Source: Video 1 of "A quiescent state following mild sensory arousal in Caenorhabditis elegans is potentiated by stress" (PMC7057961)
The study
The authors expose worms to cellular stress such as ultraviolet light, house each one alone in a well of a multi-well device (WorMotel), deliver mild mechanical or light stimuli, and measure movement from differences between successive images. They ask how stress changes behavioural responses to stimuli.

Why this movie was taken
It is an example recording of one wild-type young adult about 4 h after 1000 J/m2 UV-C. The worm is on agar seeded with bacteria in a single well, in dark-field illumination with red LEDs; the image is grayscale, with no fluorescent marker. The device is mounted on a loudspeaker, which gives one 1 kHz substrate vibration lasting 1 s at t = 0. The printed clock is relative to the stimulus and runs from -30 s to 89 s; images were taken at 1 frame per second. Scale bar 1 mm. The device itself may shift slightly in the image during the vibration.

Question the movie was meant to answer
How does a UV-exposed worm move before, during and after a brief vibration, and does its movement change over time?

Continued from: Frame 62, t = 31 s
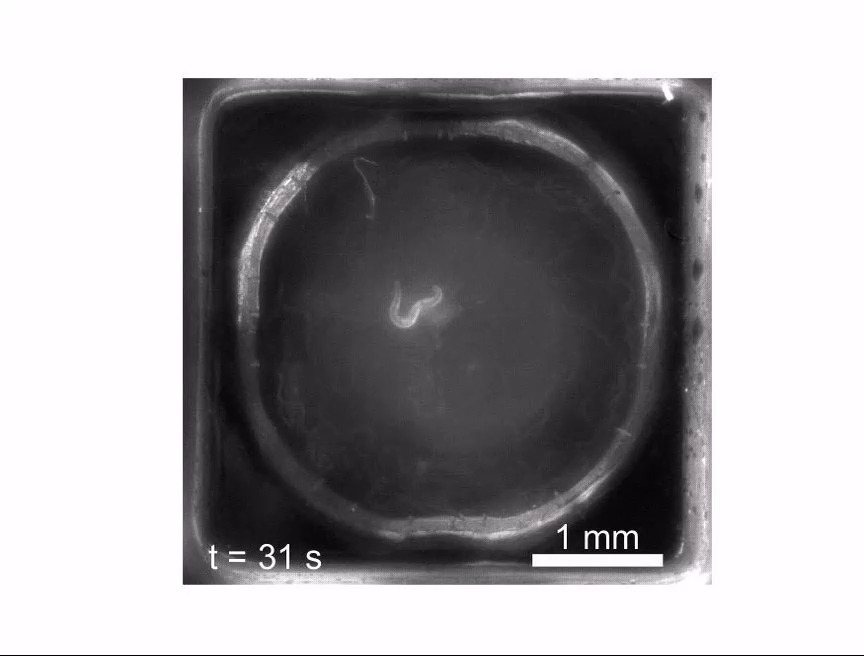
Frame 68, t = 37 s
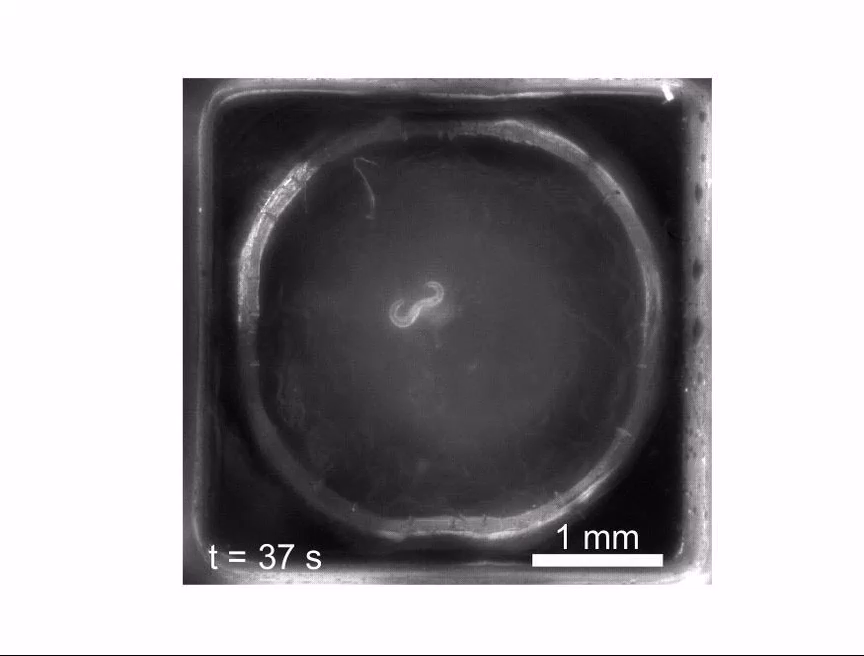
The worm is crawling again without a second stimulus, so its motor circuit has moved from quiescence into a slow, coordinated wave. It starts between 31 and 32 s, is fastest in the first two seconds and fades by 37 s. Over the interval the thinner end is drawn along its track into the U by roughly 0.15 mm, leaving it tucked into the bend, while the end at the bacterial patch pushes on and curls further round. The U stays nearly fixed on the agar as the body slides through it. The movie scores none of these seconds "quiescent".

This is stronger evidence of reversibility than the creep that ended at 27 s. The patch end leads again, as after the vibration. If the thinner end is the head, as its swings before the stimulus suggest, the worm is backing up under AVA and AVD drive; forward travel with the patch end as head is the alternative. Speed averages only about 0.03 mm each second, so inhibition by ALA and RIS may have lifted only partly; dwelling on food or UV weakness could also keep it slow.

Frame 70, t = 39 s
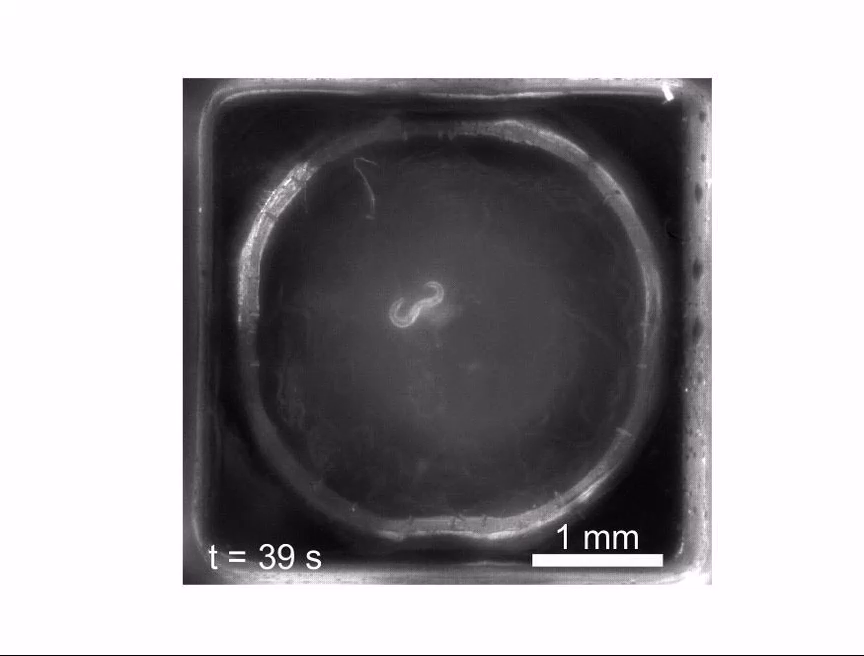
The worm has stopped again, so the slow bout that had carried it through its own bend has run out. From 37 to 39 s the U-bend stays in place, the tapered end remains tucked into it, and the curled end at the bacterial patch does not advance. The movie scores the animal "quiescent" at 38 s but not at 39 s, although the body is just as still at 39 s, so the lost score does not mark movement.

The motor circuit can therefore start a coordinated wave after quiescence but has not sustained it. Short bouts separated by stops would fit ALA and RIS inhibition that lifts only briefly, but stop-and-go movement is also normal in worms dwelling on food, and two seconds cannot separate a pause from renewed sleep-like quiescence or UV weakness.

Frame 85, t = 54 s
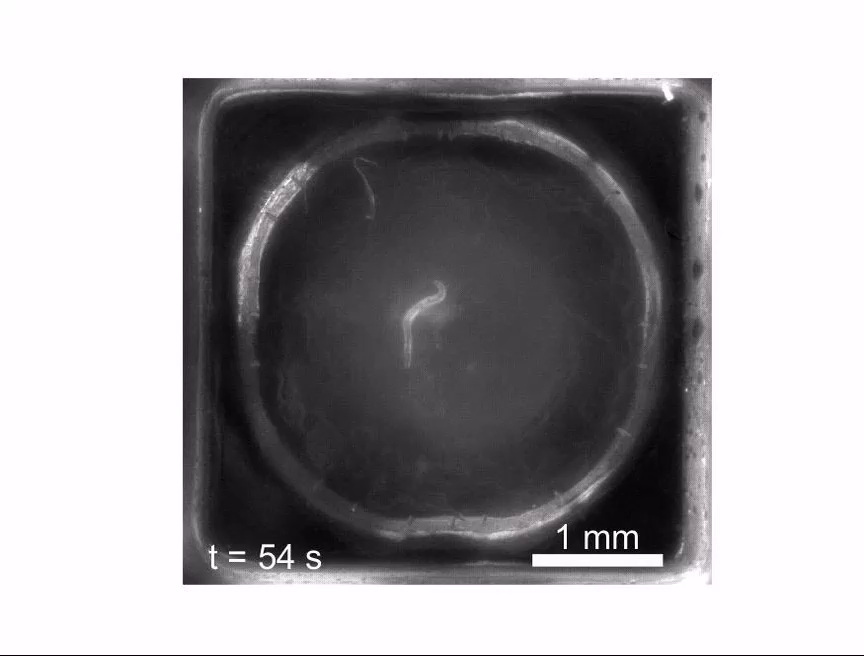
The worm stays active for much of this 15 s interval and reverses its direction of travel, so its motor circuit can still sustain whole-body waves and switch command drive without a second stimulus. From about 41 to 46 s the patch end leads round its bend and doubles back, drawing the tapered end out of the old U. The direction then flips: the tapered end leads for roughly 0.3 mm away from the patch, and the folded arm is pulled back through the bend.

The tapered end does not retrace the U but takes a new path, swinging to one side by 50 s and back by 53 s as it advances. Steering of this kind is what a head does, so the tapered end is probably the head. The flip near 46 s would then be a switch from AVA/AVD backward drive to AVB/PVC forward drive, and the patch-end-first travel after the vibration was probably a reversal too.

The stop at 39 s was only a pause. Any ALA/RIS suppression is intermittent; at about 0.04 mm per second and with little net travel, dwelling or UV weakness remains possible.

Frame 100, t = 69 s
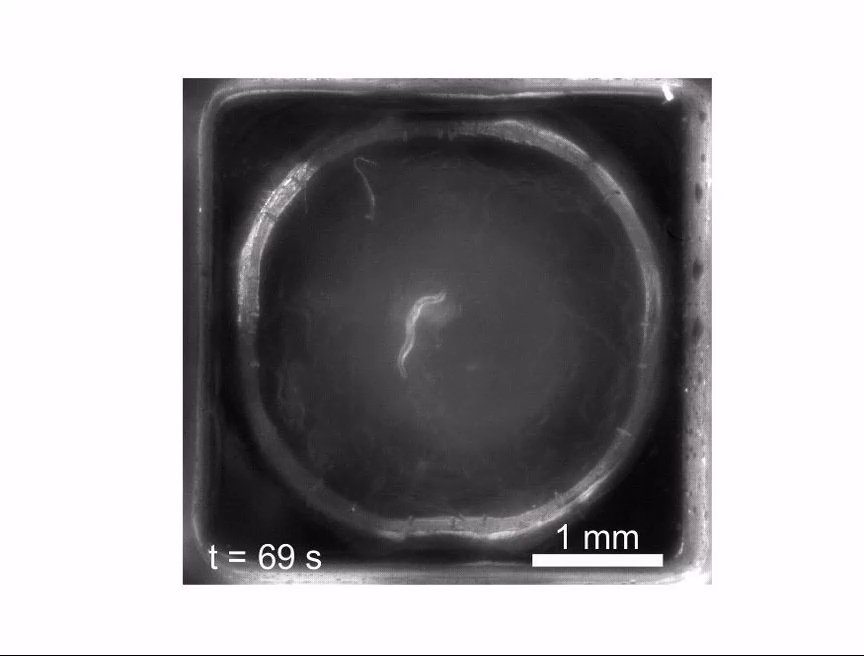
The worm slows from whole-body crawling to movement mostly at one end, so its motor circuit is still active but no longer drives much travel. Until about 60 s the tapered end leads by less than 0.1 mm while the hook at the patch unwinds as that end is pulled round its bend, continuing the direction seen at 54 s. After that the patch end and midbody hardly move, but the tapered end bends to one side by 64 s and back the other way by 69 s, a swing of about 0.1 mm.

Side-to-side bending of one end over a nearly still body is typical of head and neck muscles, which have their own motor neurons. This strengthens the tapered end as head, so the present travel is forward and the vibration response was probably a short AVA/AVD-driven reversal. In other work on UV-exposed worms, losing RIS function frees mainly the head to move while ALA is needed to quiet the body [PMC7252393], so body suppression with a mobile head could reflect ALA acting more than RIS. Local exploration while dwelling on food, or UV weakness, would look similar.

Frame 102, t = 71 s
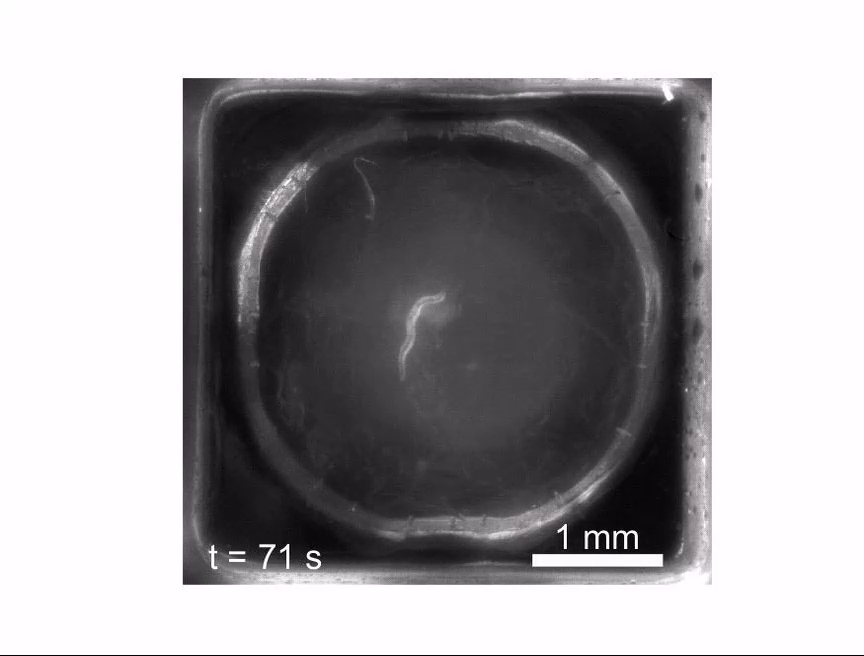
The worm is still awake enough to move its likely head end, while the motor circuit sends no visible wave through the rest of the body. Over two seconds the tapered end partly uncurls from the bend it had reached at 69 s, its tip shifting by only about 0.02 mm. The midbody and the end at the bacterial patch keep their places, and the movie does not score the animal "quiescent".

Relaxation of muscle on the inside of that bend, or contraction on the opposite side, could straighten the tip. As a continuation of the earlier side-to-side bending, this supports the tapered end as head, though a tail can also shift slightly. Head and neck motor neurons therefore probably remain active while body-wide drive is low. That would fit ALA-type suppression of the body with weaker RIS control of the head, but a pause while dwelling on food, or UV weakness, fits two such seconds equally well.

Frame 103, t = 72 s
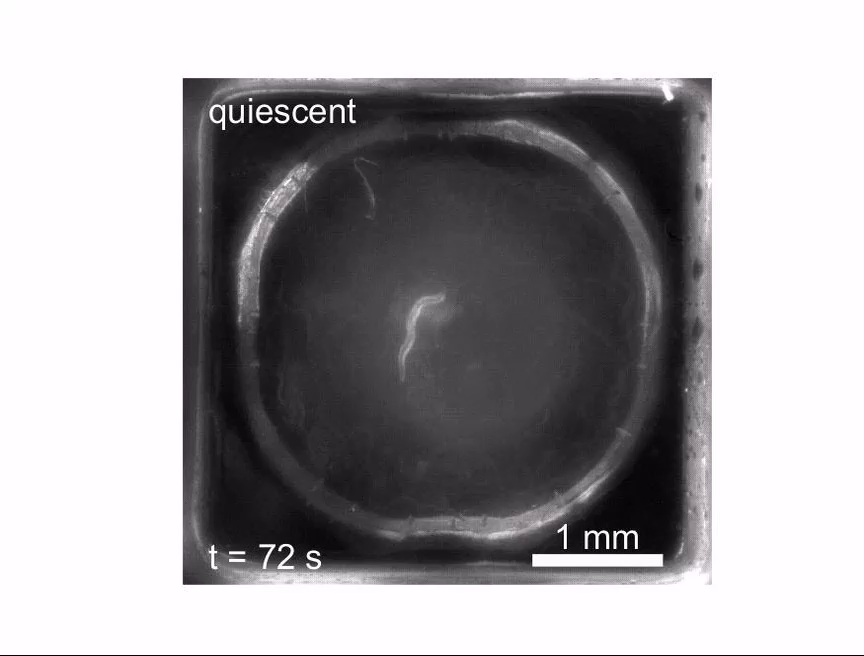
The worm has fallen still along its whole length, so the faint movement at its likely head end has paused as well. From 71 to 72 s the tapered end, the midbody bends and the end at the bacterial patch keep their places within what I can resolve, and the movie now scores the animal "quiescent".

Head and neck motor neurons are therefore producing no visible bending, just as the body motor circuit is producing no wave. This removes, for now, the contrast I drew at 71 s between an active head and a quiet body. Whole-body stillness after crawling gave way first to local bending could mean ALA- and RIS-driven inhibition is regaining control in steps, but that is a guess: one second is no longer than an ordinary pause while dwelling on food, and UV weakness also remains possible. Stillness lasting many seconds, as after the vibration response, would favour a renewed quiescent bout.

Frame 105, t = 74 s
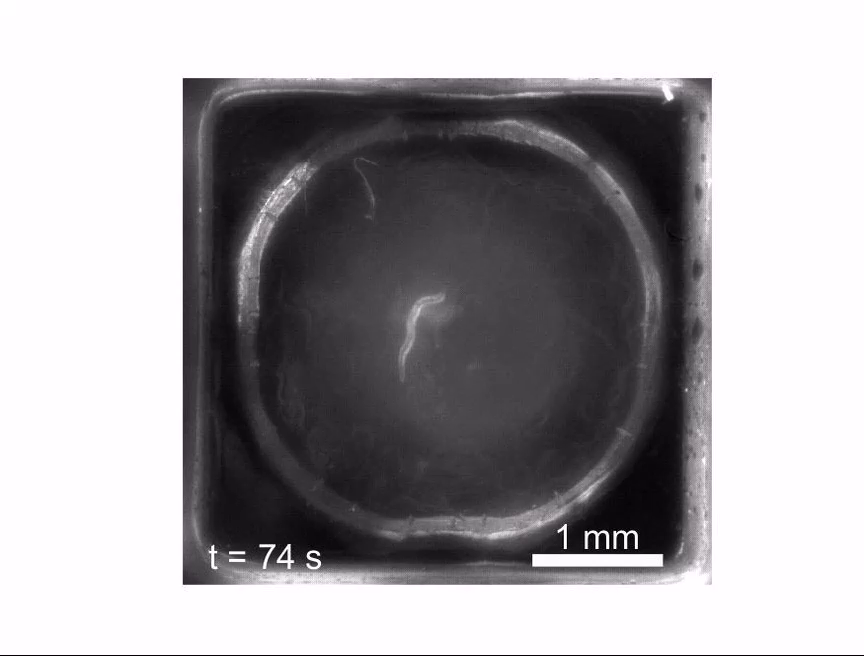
The worm stays still for these two seconds, so the pause begun at 72 s continues and the motor circuit sends no visible bend down the body. The tapered end, the midbody bends and the end at the bacterial patch keep their places. The movie scores the animal "quiescent" at 73 s but drops the score at 74 s.

That loss does not come with any visible movement, as at 39 s. Unscored seconds at 21 and 22 s did hold slow creep, so the score alone neither proves nor excludes waking. The stillness is too short to separate renewed ALA/RIS-driven quiescence from an ordinary dwelling pause or UV weakness. Bending that starts at the tapered end would support it as the head.

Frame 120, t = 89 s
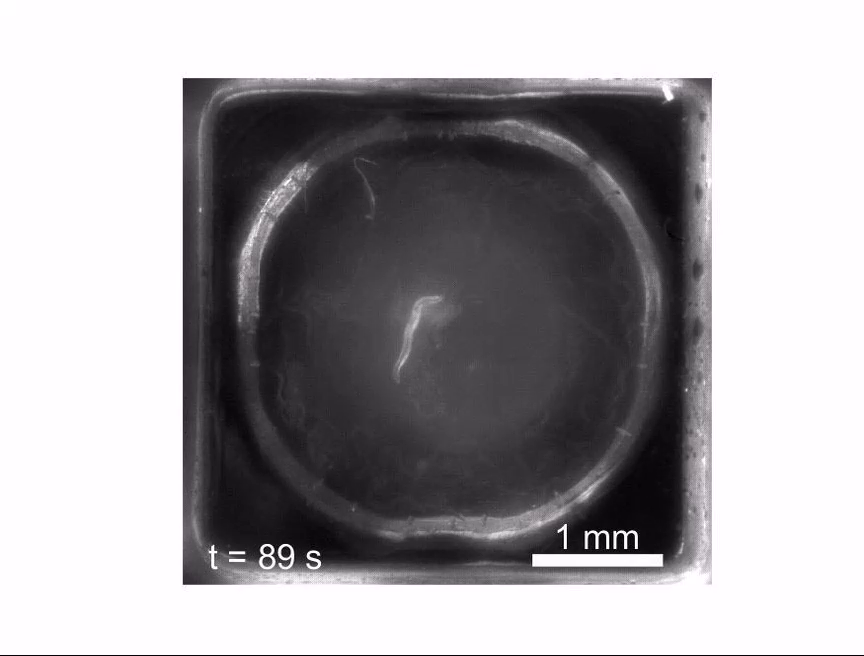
The worm is moving again without a second stimulus, but its motor circuit drives mainly one end, so the stillness at 72 to 74 s was only a pause. The tapered end first draws in slightly and hooks to one side by 82 s, then re-extends and straightens, and by 89 s its tip curls weakly the other way. These swings span less than 0.1 mm. The bend behind it flattens, while the end at the bacterial patch barely shifts.

Such repeated side-to-side bending over an anchored body strengthens the case for the tapered end as head, with head and neck motor neurons active while the AVB/PVC forward drive stays weak.

Over the whole record, the vibration evoked a brief slide, probably a reversal, followed by about 16 s of complete stillness, several seconds of slow creep and then intermittent slow movement with little net travel. That rules out paralysis and fits partial, fluctuating ALA/RIS suppression, but without neuronal recordings or many unexposed worms, dwelling on food or UV weakness remains possible.

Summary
Crawling depends on motor neurons sending alternating bends through the body-wall muscles. Known touch receptor neurons can trigger it through command interneurons, whereas ALA and RIS can suppress it after stress. From -30 to -1 s this UV-exposed adult made weak bends in short bouts, shifting back and forth by about 0.05 mm, with still spells of up to about 6 s. It was still at -2 and -1 s. At the vibration (0 to 1 s) its motor circuit drove the body along its own track, probably in reverse, and the slide continued until about 3 s, at under 0.1 mm per second. By 4 s the worm had nearly stopped, and from 5 to 20 s it was motionless. It crept by less than 0.1 mm from 21 to 27 s, then was still to 31 s. Without another stimulus it crawled slowly from about 32 to 37 s, paused, then resumed and switched its direction of travel at about 46 s. After about 62 s movement was mostly at the tapered end, probably the head, with a pause at 72 to 74 s. Muscles and motor circuits therefore still worked, but their drive was low and intermittent.

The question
Movement does change over time: weak and intermittent before the vibration, a short slide during and just after it (0 to 3 s), complete stillness (5 to 20 s), then slow, interrupted recovery (from 21 s). The movie answers this clearly for this one worm. Movement that starts with the vibration after two still seconds favours an evoked response, but brief spontaneous bouts also occur, so one trial cannot prove it, nor that the stop was caused by the stimulus. It cannot show that UV is responsible, or that ALA or RIS act. In companion recordings, one unexposed worm kept moving after the same vibration and was never scored quiescent, but another was quiescent from 4 to about 17 s, so such a stop does not require UV. How often each occurs needs many worms.

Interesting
First, the vibration was followed by a longer stillness (16 s) than any before it. In other work taps leave awake worms crawling faster for up to two minutes [PMC6162336], so here the arousal itself may recruit inhibition, which UV might strengthen. Confidence is high for the stillness and low for the cause. Many stimulated and sham trials, with and without UV, in wild-type, ALA-defective *ceh-17* and RIS-defective *aptf-1* worms would test it.

Second, one end bent repeatedly while the body barely moved (62 to 71 s, 75 to 89 s). In UV-exposed worms, RIS mainly quiets the head and ALA the body [PMC7252393], so ALA-type suppression with weak RIS control could give this pattern, though foraging while dwelling looks similar. Confidence is low to moderate. Higher magnification with calcium imaging of RIS, ALA and head and body muscles, plus pumping counts, would help.

Third, if the tapered end is the head, the slow travel from about 32 to 46 s was backward, unusually long for a spontaneous reversal even with a pause within it. Backward drive may persist under stress, or the head assignment is wrong. Confidence is low. Identifying the pharynx and imaging AVA and AVB would decide.

